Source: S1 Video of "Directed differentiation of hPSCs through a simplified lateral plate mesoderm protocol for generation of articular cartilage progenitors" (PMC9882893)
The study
The authors treat human embryonic stem cells (lines Man-13 and Man-7) with a timed series of growth factors and small molecules, aiming to take them through a lateral plate mesoderm stage and then towards cartilage, bone or heart lineages. They test the identity of the cells at each stage.

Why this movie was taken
It belongs to the cardiac arm, used as a check on the lateral plate route. Day 4 cells were cultured on without the day 5-6 CHIR99021 (WNT-activating) pulse, then moved at day 6 to a cardiac differentiation medium. The culture is filmed at day 11. It is a single greyscale transmitted-light view of living cells in a dish, with no fluorescent marker described. Which of the two lines is shown is not stated. Frame interval, playback speed, magnification and scale are not given; many of the 289 frames are repeats (about 115 are distinct). Two companion videos have the same caption.

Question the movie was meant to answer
What do the cells in a day 11 cardiac-directed culture look like, and do they show any behaviour over time that bears on their cell type; if so, where and in what pattern?

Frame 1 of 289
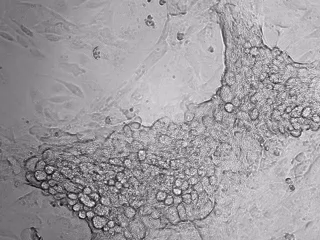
By day 11 this human stem cell-derived culture has sorted into two arrangements. Rounded cells have piled into two thick, probably multilayered aggregates that run into each other through a broad junction, and a cord-like strand leaves the second one. Flat, spindle-shaped cells lie thinly spread on the surrounding dish. The smooth, concave edge running from the strand to the junction suggests tissue under tension, though a still frame cannot show whether that tension is steady or actively generated. The flat cells look fibroblast- or stromal-like, but with no marker their identity, like that of the aggregate cells, is open.

Lateral plate mesoderm normally gives rise to heart as well as limb skeleton progenitors. Here the cells were spared the day 5-6 WNT-activating pulse; in established cardiac protocols, WNT is activated to make mesoderm and then inhibited to promote cardiomyocytes [PMC6920374]. Such cells, once they assemble sarcomeres and calcium-handling machinery, fire spontaneously: membrane depolarisation admits calcium, the sarcoplasmic reticulum releases more, myosin pulls on actin, and gap junctions pass the excitation on so that neighbours shorten together.

The movie therefore tests function: do the aggregates contract repeatedly, and as one unit or in patches? The bright, round cells, crowded along the aggregate margins but also scattered across them, may be loosely attached, blebbing or dying; those would move only passively with any contracting tissue beneath.

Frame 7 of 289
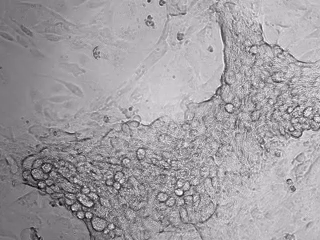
The aggregates are probably relaxing after a shortening that was already under way, or near its peak, when the movie began. Cells at the far tip of the larger aggregate shift outward, while those at its opposite end shift the other way, so the tissue lengthens. The change appears as one step at frame 6; each picture is held for about five frames, so neither its speed nor its completion can be read yet. Many rounded cells also lose their sharp outlines, which would fit a thick, bunched mass flattening and carrying them out of focus.

Distant spindle cells stay put, which rules out drift of the dish, whereas cells and debris beside the aggregate are dragged along. The second aggregate lengthens as well: its outer side moves away from the junction about as far as the larger mass's tip moves, while the junction itself hardly shifts. Each mass thus spreads about its own middle, which suggests that both had been shortened and not only the larger one.

In cardiomyocytes, calcium is pumped back into the sarcoplasmic reticulum, myosin releases actin and stretched attachments recoil. One lengthening cannot establish that here; a repeat of the full cycle would.

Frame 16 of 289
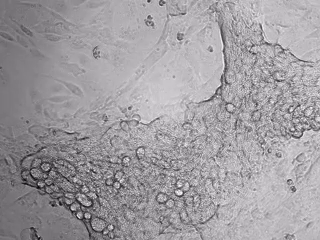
The aggregates are finishing their relaxation and then resting; no new shortening begins. Rounded cells at the far tip of the larger aggregate creep slightly further outward, while those at its opposite end and at the junction shift slightly the other way. The second aggregate also spreads a little more, its outer side moving further from the junction. Both masses are therefore still lengthening, each about its own middle, and the distant spindle cells again stay put. Most of this remaining movement is over by frame 11, leaving only a trace of change to frame 16.

A large recoil followed by a smaller tail would fit muscle-like relaxation, in which the last calcium is cleared, the remaining cross-bridges detach, and a viscous, cell-rich mass settles under the elastic pull of its attachments. Passive recoil after any other pull could look the same. If these are cardiomyocytes, this pause is probably the interval between beats, and the next test is whether shortening restarts unprompted.

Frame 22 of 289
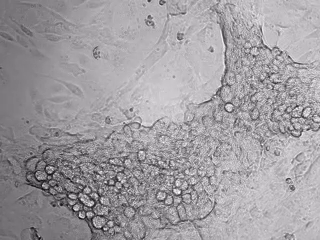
The aggregates are contracting again after their rest, as expected of spontaneously beating cardiomyocyte tissue. Cells at the far tip of the larger aggregate pull inward and those at its opposite end move to meet them, so this mass shortens toward its middle. The second aggregate does the same around a centre of its own: its outer side sweeps inward at least as far as the tip, while the junction moves little. Nearby debris is dragged along, but the distant spindle cells stay put. The full shortening appears in a single picture step, at frame 21, whereas the preceding lengthening was spread over two or more.

Rounded cells regain sharp outlines across both aggregates, probably because the mass bunches and lifts them into focus.

This reverses the earlier lengthening, making passive recoil alone unlikely. Probably a new action potential has released calcium and re-engaged myosin. The seen area of the two masses shrinks by similar amounts, about 8% and 9%, so the second probably generates force itself and is not merely pulled; their joint timing fits gap-junction coupling. A regular rhythm remains to be shown.

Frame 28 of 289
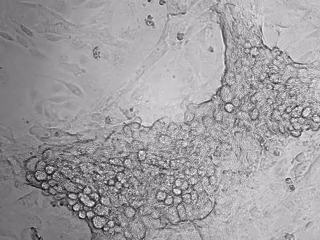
The aggregates are holding their contraction, with no relaxation under way yet. Rounded cells across both aggregates stay bunched and sharply outlined. At the junction, debris stuck beside the tissue creeps only slightly further toward the larger aggregate, while the loose debris beyond it and the distant spindle cells stay put. That small creep is complete by frame 27, and its direction matches the preceding shortening, so it is probably the last of the pull being taken up by soft tissue between the two masses.

If these are cardiomyocytes, a hold like this fits a long action potential plateau: calcium keeps entering, cross-bridges keep cycling, and their force balances the stretched attachments, so tension can persist with almost no movement. Repeated images may lengthen the apparent hold, so its real duration cannot be read here. A second relaxation, like the one that opened the movie, would complete the cycle.

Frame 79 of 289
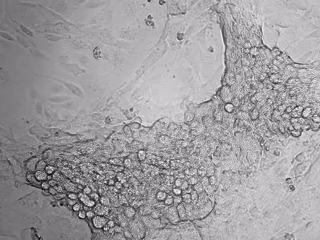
The aggregates are now beating repeatedly, the behaviour expected of cardiomyocytes. They release the held contraction by frames 32-37, rest, shorten again at frame 48, release over frames 58-63, rest until about frame 73, and shorten once more at frame 74, reaching full contraction by frame 79. Onsets at frames 21, 48 and 74 give a cycle of about 27 frames.

Shortening is quicker than lengthening: it is almost complete within one picture step, while release takes about two. That would fit abrupt calcium release followed by slower pumping back into the sarcoplasmic reticulum, with viscous recoil as an alternative.

The stroke at frame 74 is caught before it ends, and it is uneven. The second aggregate is then about 95% shortened, the larger one under 80%, and its far tip only about 60%; the junction has not yet been drawn toward the larger mass. The second aggregate therefore leads, which would fit excitation spreading from its side, probably through gap junctions.

Cells return almost exactly to their earlier contracted positions, and the distant spindle cells do not join in, so the cycle is elastic, without migration or remodelling. Rhythm strongly supports a cardiac identity, but only markers could confirm it.

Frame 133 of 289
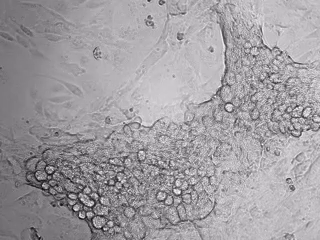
The aggregates keep beating at a steady pace, as a cardiomyocyte tissue driven by its own pacemaker would. They release over frames 84-90, contract again from frame 100, release over frames 111-121, rest, and are fully shortened once more at frame 132.

Frame 100 catches a stroke in progress. The second aggregate has made about 70% of its shortening, the adjoining end of the larger one about half, and the far tip almost none, although the tip is already being carried inward. The junction is meanwhile pulled toward the second aggregate, past its resting place, before being drawn back by frame 105. Shortening thus travels from the second aggregate through the junction to the far tip, and the second mass must be pulling actively.

In other work, many stem cell-derived cardiomyocytes have almost no inward-rectifier potassium current [PMC4315032], although some lines have adult-like levels [PMC5918194]; a small current lets pacemaking currents depolarise the cell unprompted, which may set the rhythm here.

The rounded cells return to nearly the same places as at frame 79, with no visible weakening or cell loss. The strand and its concave edge shift toward the aggregates with each beat, so they take part at least passively.

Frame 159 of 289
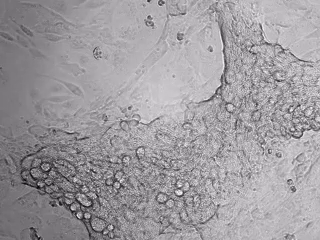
The aggregates go through the relaxation half of another beat and end it at rest. They stay shortened through frame 141, have lost a little over half of their shortening at frame 142, and are almost fully lengthened by frame 147, with only a trace of movement afterwards. The two masses release nearly together: each retains about 40% of its shortening at frame 142, and rounded cells lose their sharp outlines in both. Relaxation therefore does not repeat the clear order seen in the last stroke, from second aggregate to far tip. That could mean that cells excited later stay contracted for less time, or that the shared elastic tissue recoils as one; it says nothing certain about calcium removal.

No new shortening has begun by frame 159. The last appeared at frame 132, so the next is due about now if the rhythm of some 27-30 frames holds. The cells are probably in diastole, with pacemaker currents drifting the membrane toward threshold.

The strand widens slightly as tension falls, and its concave edge bows outward and slides back along the strand's length, so it follows the beat at least passively.

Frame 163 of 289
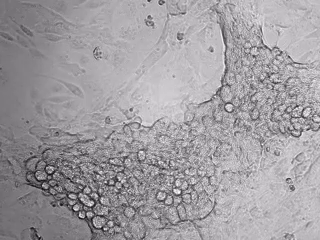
The aggregates have fired the next beat on schedule. Last seen resting at frame 159, they are fully shortened by frame 163, about 31 frames after the previous onset. Going from rest to full shortening within one picture step fits a pacemaker reaching threshold and triggering abrupt calcium release; this stroke was too quick to show which part led.

The larger aggregate draws in from several sides: its tip moves toward the middle, and rounded cells near its two long margins move toward each other, so it shortens in both directions, by roughly 3% along its length and 5% across. Shortening along one axis alone should make the tissue bulge sideways, so its contractile cells are probably oriented in several directions, without the shared alignment of mature heart muscle. The displaced volume probably goes upward, fitting the rounded cells sharpening across both aggregates.

The second aggregate contracts just as strongly around its own centre, its outer side sweeping inward slightly further than the larger mass's tip, and the strand narrows a little. Material on the thin layer beside the larger mass is dragged inward while distant spindle cells stay still, so the pull fades with distance.

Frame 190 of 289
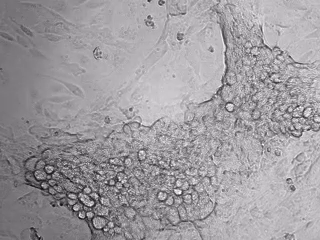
The aggregates complete another beat and are caught part-way into the next. They hold their shortening through frame 173, have lost more than half of it at frame 174, are almost fully relaxed by frame 179, and rest through frame 188. From frame 189 they are shortening again, close to one cycle of about 28 frames after the previous onset, so the pacemaker rhythm probably continues.

The stroke is uneven. The second aggregate has made about 95% of its shortening, the larger one only about 77%, and the region near its far tip about 60%; the tip has already been carried most of the way inward. The junction still sits at its resting distance from the larger mass, held between the two pulls. This is the order seen in earlier part-finished strokes, at frames 74 and 100, and fits an excitation that starts in or beyond the second aggregate and spreads through gap junctions to the tip. Slow mechanical take-up cannot be excluded, but it would not easily make the second mass shorten first. The distant spindle cells remain still.

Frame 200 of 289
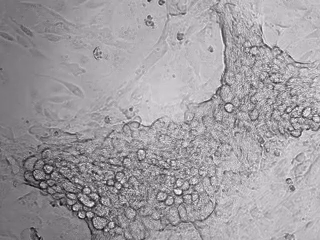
The aggregates complete the contraction caught at frame 190 and are already relaxing by frame 200. The far tip of the larger aggregate and the second aggregate both reach full shortening by frame 195. Over the same step the junction, until then held at its resting place, is drawn toward the larger mass.

The junction's late shift fits the order of the stroke. While the second aggregate alone is strongly shortened it holds the junction toward itself; once the larger mass catches up, the two pulls come closer to balance and the junction moves back. Its lag therefore need not mean that the junction's own cells are excited last, though a calcium or voltage signal would be needed to follow the excitation itself.

At frame 200 both aggregates have given up about a third of their shortening and the far tip has made about 40% of its outward journey, while the junction has not yet moved. Calcium removal and cross-bridge release are probably under way in both masses at once, so that their pulls on the junction fall together. The distant spindle cells stay still.

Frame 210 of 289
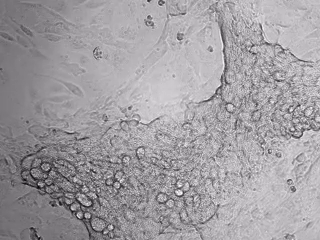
The aggregates finish relaxing from the beat they were holding, as cardiomyocytes would when calcium returns to the sarcoplasmic reticulum and cross-bridges let go. Already about a third released at frame 200, both masses lose nearly all of their remaining shortening by frame 205: the far tip lengthens outward, the second aggregate's outer side swings away from the junction, and the junction itself recoils away from the larger mass. Only small changes follow to frame 210.

Rounded cells lose sharp outlines in both aggregates over the same frames, probably as the bunched mass flattens. The two masses release almost in step, unlike the preceding contraction, which the second aggregate led. The junction is the exception: it stayed in place while the tip had made about 40% of its outward move, and recoils only now. Near-simultaneous release fits electrically coupled repolarisation, but a shared elastic tissue would also recoil together. The timing, about 28 frames after the previous relaxation, keeps the rhythm going; the distant spindle cells remain still.

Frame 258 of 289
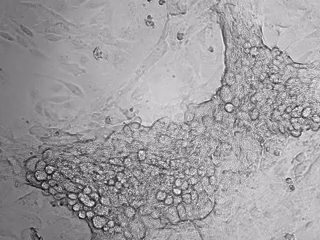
The aggregates are still beating, and frame 258 catches them in a strong contraction. After the rest seen at frame 210 they begin to shorten at frame 221, are fully contracted by frame 226, are about a third released at frame 231 and almost fully by frame 237, rest through frame 251, and contract again from frame 252. At frame 221 the second aggregate is again ahead, about 95% shortened against 77% for the larger mass, and it is slightly ahead at frame 252 too, so the same side leads each beat that is caught in progress.

The last two intervals, about 31 frames each, are longer than the 27 or so of the opening beats. If the pictures were taken at even spacing, the pacemaker has slowed by about a tenth or more. The stroke still takes about one picture step and the release about two, so what lengthens is mainly the rest, as it would if diastolic depolarisation reached threshold later.

Individual rounded cells in the second aggregate sharpen in the same arrangement at frames 230 and 258, and the shortening is as deep as before, so the slower rhythm comes without visible fatigue or rearrangement. The distant spindle cells remain still, so contraction belongs to the thick tissue.

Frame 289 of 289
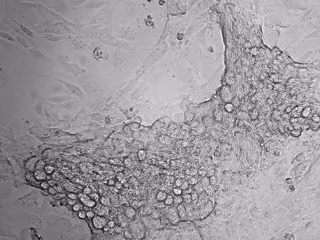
The aggregates complete one more relaxation, contract again and are just starting to release as the movie ends. They are half released at frame 263, lengthened by frame 268 and rest through frame 278. A new stroke is caught at frame 279 and is complete by frame 284. This interval is about 28 frames, shorter than the 31 of the two before it, so the rhythm varies from beat to beat; over the movie the cycle averages about 29 frames, near 27 at first and near 30 later.

Frame 279 shows the earliest moment of any stroke. The second aggregate has made nearly half of its shortening, the adjoining end of the larger mass about a fifth and its far tip none, and both masses are smeared by fast motion. The rounded cell at the junction and debris beside it are pulled toward the second aggregate. The second aggregate is therefore contracting itself and leads, with the larger mass first towed and then shortening in turn.

At frame 289 about a tenth of the shortening has already been given up. The contracted shape before that nearly matches frame 258, and the distant spindle cells remain still. Sustained, coordinated beating in the thick tissue strongly supports cardiomyocytes, though not every cell need be one.

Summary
Human stem cell-derived tissue at day 11 beats as two joined, thick aggregates, probably because pacemaking cardiomyocytes depolarise unprompted, release calcium and shorten. The movie opens contracted and is relaxing by frame 6. Ten further contractions begin near frames 21, 48, 74, 100, 132, 163, 189, 221, 252 and 279, a mean cycle of about 29 frames. The file holds only about 56 different pictures, each shown for five or six frames, so no rate in seconds can be given.

During each beat both masses draw in around centres of their own, shrinking in seen area by about 8% (larger) and 9% (second). The second mass shortens first, then the adjoining end of the larger one, then its far tip. Shortening takes about one picture step and release about two, with the masses releasing nearly together. Rounded cells sharpen as the tissue bunches, probably thickening upward. The contracted shapes return from beat to beat without visible fatigue or remodelling. Gap junctions probably coordinate the two masses, with mechanical pull adding to it. Nearby thin layers and debris are tugged, while distant spindle cells do not beat.

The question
The culture contains thick aggregates that run into each other through a broad junction, with a strand leaving the second, surrounded by flat spindle cells. The aggregates contract rhythmically and unprompted, in a fixed order within each stroke that is caught in progress. Frames 22, 163 and 258 show contracted tissue and frames 16 and 159 relaxed tissue; frames 100 and 279 catch strokes half-way. The movie therefore answers the behavioural question clearly. The two companion fields, with the same caption, also beat, with shorter cycles of roughly 20 and 17 frames, so the behaviour is not peculiar to this spot.

It answers identity only partly. Sustained beating strongly supports functional cardiomyocytes, but unlabelled cells cannot be assigned individually, and rounded cells may be passengers. Without a culture that received CHIR99021 for comparison, the movies cannot show efficiency, or that omitting it caused this fate.

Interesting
1. The beat has a consistent direction. In all the strokes caught clearly unfinished (frames 74, 100, 189, 221 and 279) shortening is greatest in the second aggregate and least at the larger one's far tip, and the tip is carried inward before its own region shortens. This suggests a pacemaker in or beyond the second aggregate. Confidence is moderate to high for the mechanical order, lower for the electrical one; voltage imaging, then cutting the junction, would test it.

2. Contraction is faster than relaxation throughout the tissue. It could reflect abrupt calcium release followed by slower removal, or viscous recoil. Confidence is moderate to high for the asymmetry; high-speed imaging with calcium recording and SERCA inhibition would test the cause.

3. The rhythm may slow. The first four intervals are close to 27 frames; later ones range from about 28 to 32, with the extra time spent mainly at rest. Cooling, medium change or ordinary beat-to-beat variation could explain it, as could uneven image capture. Confidence is low to moderate; a longer, time-stamped recording at controlled temperature would decide.

4. The culture is functionally mixed: distant spindle cells stay still while thick tissue beats. They could be stromal cells, undifferentiated progenitors or non-beating cardiomyocytes. I am confident they show no visible contraction, but not of their identity. Staining the same field for cardiac troponin T, vimentin and connexin 43, with calcium imaging, would show which cells are cardiac and coupled.

